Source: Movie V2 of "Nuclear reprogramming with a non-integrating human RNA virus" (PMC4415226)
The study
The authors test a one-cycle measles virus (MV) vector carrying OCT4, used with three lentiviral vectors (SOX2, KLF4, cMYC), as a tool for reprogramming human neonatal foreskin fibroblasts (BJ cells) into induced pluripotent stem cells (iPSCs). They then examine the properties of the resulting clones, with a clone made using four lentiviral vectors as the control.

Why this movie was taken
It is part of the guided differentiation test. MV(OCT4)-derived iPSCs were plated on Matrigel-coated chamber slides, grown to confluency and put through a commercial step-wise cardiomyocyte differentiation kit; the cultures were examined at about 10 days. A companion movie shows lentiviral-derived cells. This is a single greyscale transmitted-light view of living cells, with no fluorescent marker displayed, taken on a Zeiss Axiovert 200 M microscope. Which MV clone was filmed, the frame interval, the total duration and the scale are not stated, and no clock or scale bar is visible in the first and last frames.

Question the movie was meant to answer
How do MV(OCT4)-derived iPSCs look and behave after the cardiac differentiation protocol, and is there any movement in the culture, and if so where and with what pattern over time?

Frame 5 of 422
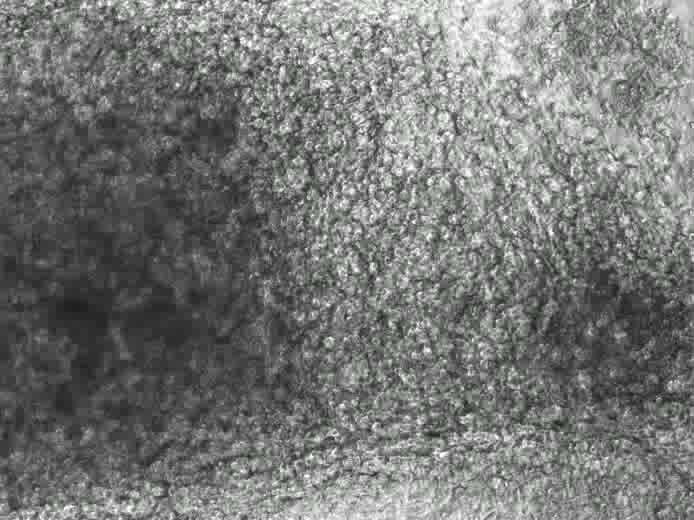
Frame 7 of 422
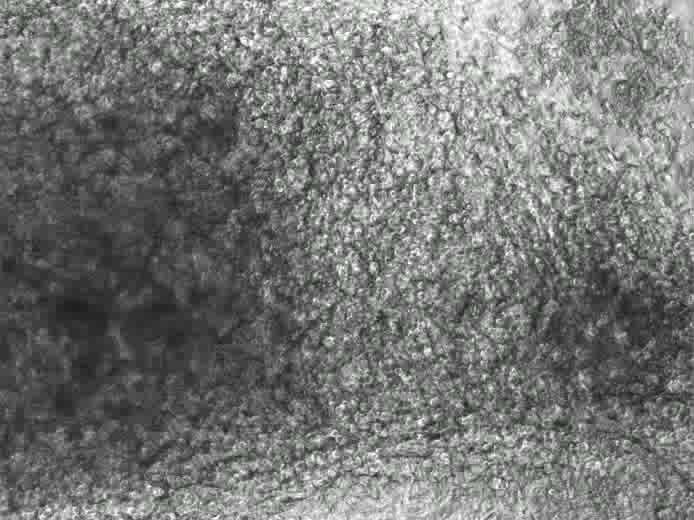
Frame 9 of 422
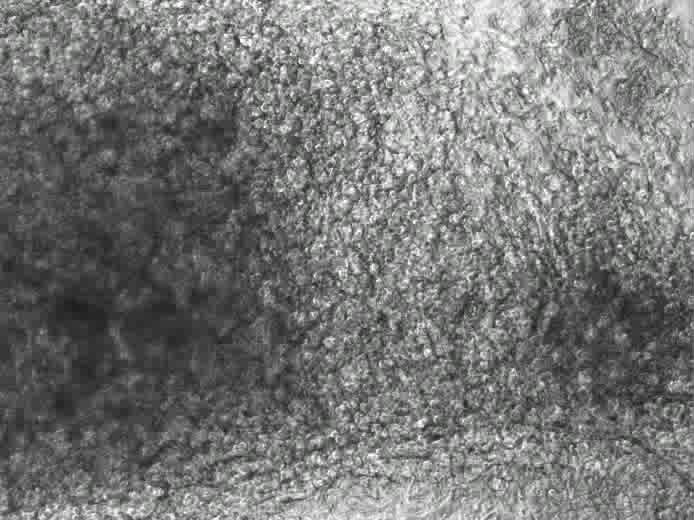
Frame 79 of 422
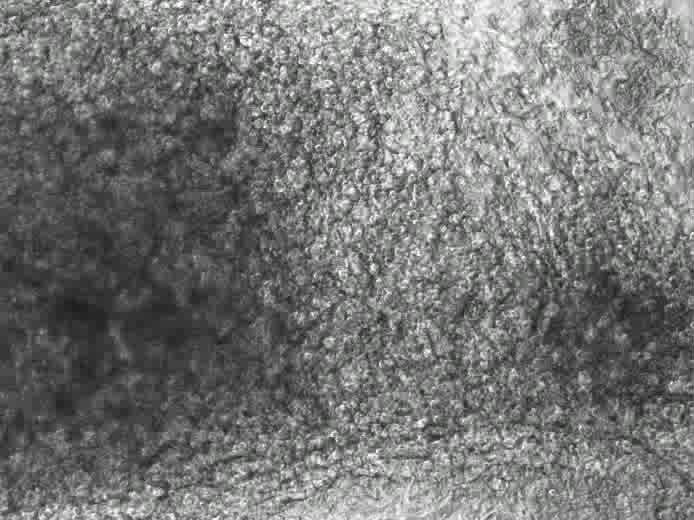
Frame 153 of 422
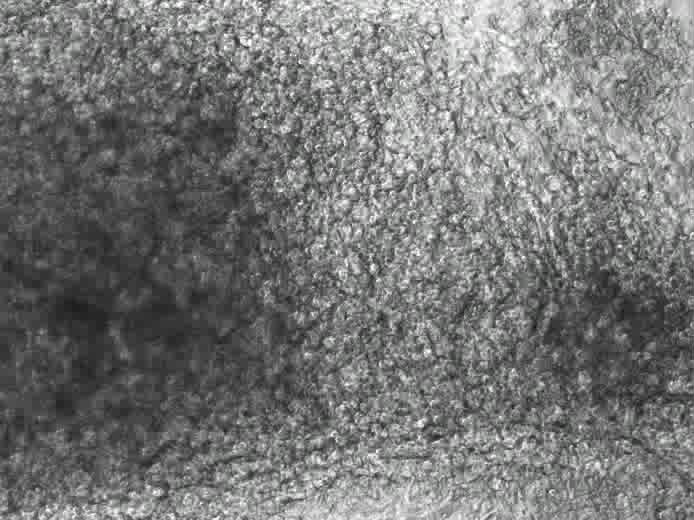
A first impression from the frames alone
A second contractile area may sit beside the larger mound, locked one-to-one to the strand zone. The kymograph through the larger mound's outer margin shows the tissue displaced once per cycle through the whole movie, with movement fading toward the denser tissue. My notes record that the tissue between the mounds and the larger mound's core move much less in the same twitches. If the strand zone alone drove the motion, displacement should fall with distance from it rather than fade and then reappear at the far side. A simple reading is at least two contractile areas joined by an excitable bridge that moves little. This goes beyond the earlier picture of one shortening zone dragging passive neighbours. Pulling along a route through the upper or lower margin, or from outside the field, remains possible.

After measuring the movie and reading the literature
Far edge of beating tissue contracts by itself
In one filmed sheet of heart-like cells grown from reprogrammed skin cells, the far edge of a thick mound shortened with the main beating zone on all 53 measured beats but let go sooner, and tissue between them was moved first one way and then the other.

What cannot be tested comes first: this movie has no calcium or voltage signal and no intervention, so how the areas are coupled, and whether the tissue between them is excitable, stays open. The claim is limited to one field and 53 beats.

The first reader suspected that the margin of the larger mound, far from the obvious beating strands, is itself contractile. Measurement supports that. On 53 of 53 beats the far margin twitches with the strands, and a line across it shortens, by 2.3% on average against 3.9% across the strands. The margin moves inward, toward the mound, not out of the field. Rest compared with rest gives essentially nothing, motion injected only at the strands gives nothing at the far margin, and a rigid shift at the frame edge gives no false shortening. A simple elastic sheet with one motor at the strands predicts slight stretching at the far margin, not shortening.

The strongest evidence is timing. Onsets agree to within about 0.1 frame, with no consistent order. But three of three far-margin patches relax before the strands in 53 of 53 beats, by 0.4 to 0.6 frame, at three thresholds. Tissue merely dragged by the strands should not let go first. A site on the upper margin between them moves left and then right in 53 of 53 beats. Two pulls fading at different times would do this; that is inference.

Several results go against the simple model of two areas and a quiet bridge. Shortening of about 2% runs along the upper margin and joins both areas at a 1% threshold; they separate only at 1.5%. A band between the mounds shortens too, and weaker separate zones lie along the lower margin. Compression froze about half of the core's pixels, so its stillness is insecure. Motion is greatest at the frame edge, so the far area may extend outside the field, and tilting of thick tissue may contribute.

The companion lentiviral movie shows several shortening foci but not the staggered relaxation.

The source paper says only that contracting cells were seen, and its one figure of this experiment is fixed-cell staining. The general behaviour is published: PMC5583397 maps several centres in iPSC cardiomyocyte cultures that synchronise even across non-beating cells, and PMC9299844 describes multiphasic motion from mechanically competing cells. What remains new is a well-measured instance with early-relaxing margins. It is real but ordinary. Calcium or voltage imaging, with a cut between the areas, would decide the coupling.

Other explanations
1) One strand-zone motor with passive neighbours: about 3%. Against: a check model, shortening in 53/53 beats, earlier relaxation in 53/53. Not excluded in full: the model is uniform apart from a core, linear and two-dimensional. 2) Far margin moved only by muscle outside the field: about 7%. A pull predicts outward motion; inward motion and shortening are seen. A push from outside is untested. A contractile area straddling the frame edge is likely enough, since motion is largest at the edge, but that is still a second area. 3) Tilting or out-of-plane motion of a thick margin mimicking shortening: about 5% as main cause; untestable in one focal plane. 4) Compression or matching artefact: under 2% at the far margin (controls), but quite possible for the stillness of the core. 5) Independent pacemakers in step by chance: under 1% (lag SD 0.05-0.08 frame, 53 beats). These rivals sum with the 88% only approximately.

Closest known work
PMC5583397 (opened at passages), nearest: convergence maps separate active centres from passive deformation in iPSC cardiomyocyte cultures, and centres become synchronised across the field 'even if contractile centers are separated by a barrier of non-beating cells'. Same: several centres, one rhythm. Left as new: the earlier relaxation of a mound margin and the resulting reversal between zones, seen in this one field; not found in the passages read. PMC9299844 (opened at passages): multiphasic local contraction in iPSC cardiomyocyte monolayers on rigid surfaces, modelled as stronger cells stretching weaker ones; the same type of mechanism for reversal, at monolayer scale. PMC7511828 (opened at passages): contraction from multiple sites under one propagating excitation, relaxation from the sheet centre; here the margins relax first. PMC3123623 (opened at passages): fibroblasts can link two cardiomyocyte networks electrically, with slowed conduction and intermittent loss of synchrony; no loss in 53 beats here. PMC8886216 (opened at passages): regional lag maps.

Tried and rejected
A dense map of every frame did not return; replaced by beat-phase averages. Single-source driving: rejected. Outside pull: rejected on direction; outside push not tested. Two fully separate areas: not kept. A consistent onset order: not kept (31/53 to 53/53 across patches). Core stillness as inactivity: not used. Staggered relaxation as a general property: not kept, absent in the companion. Seconds and micrometres: not given, since scale and frame interval are unknown.

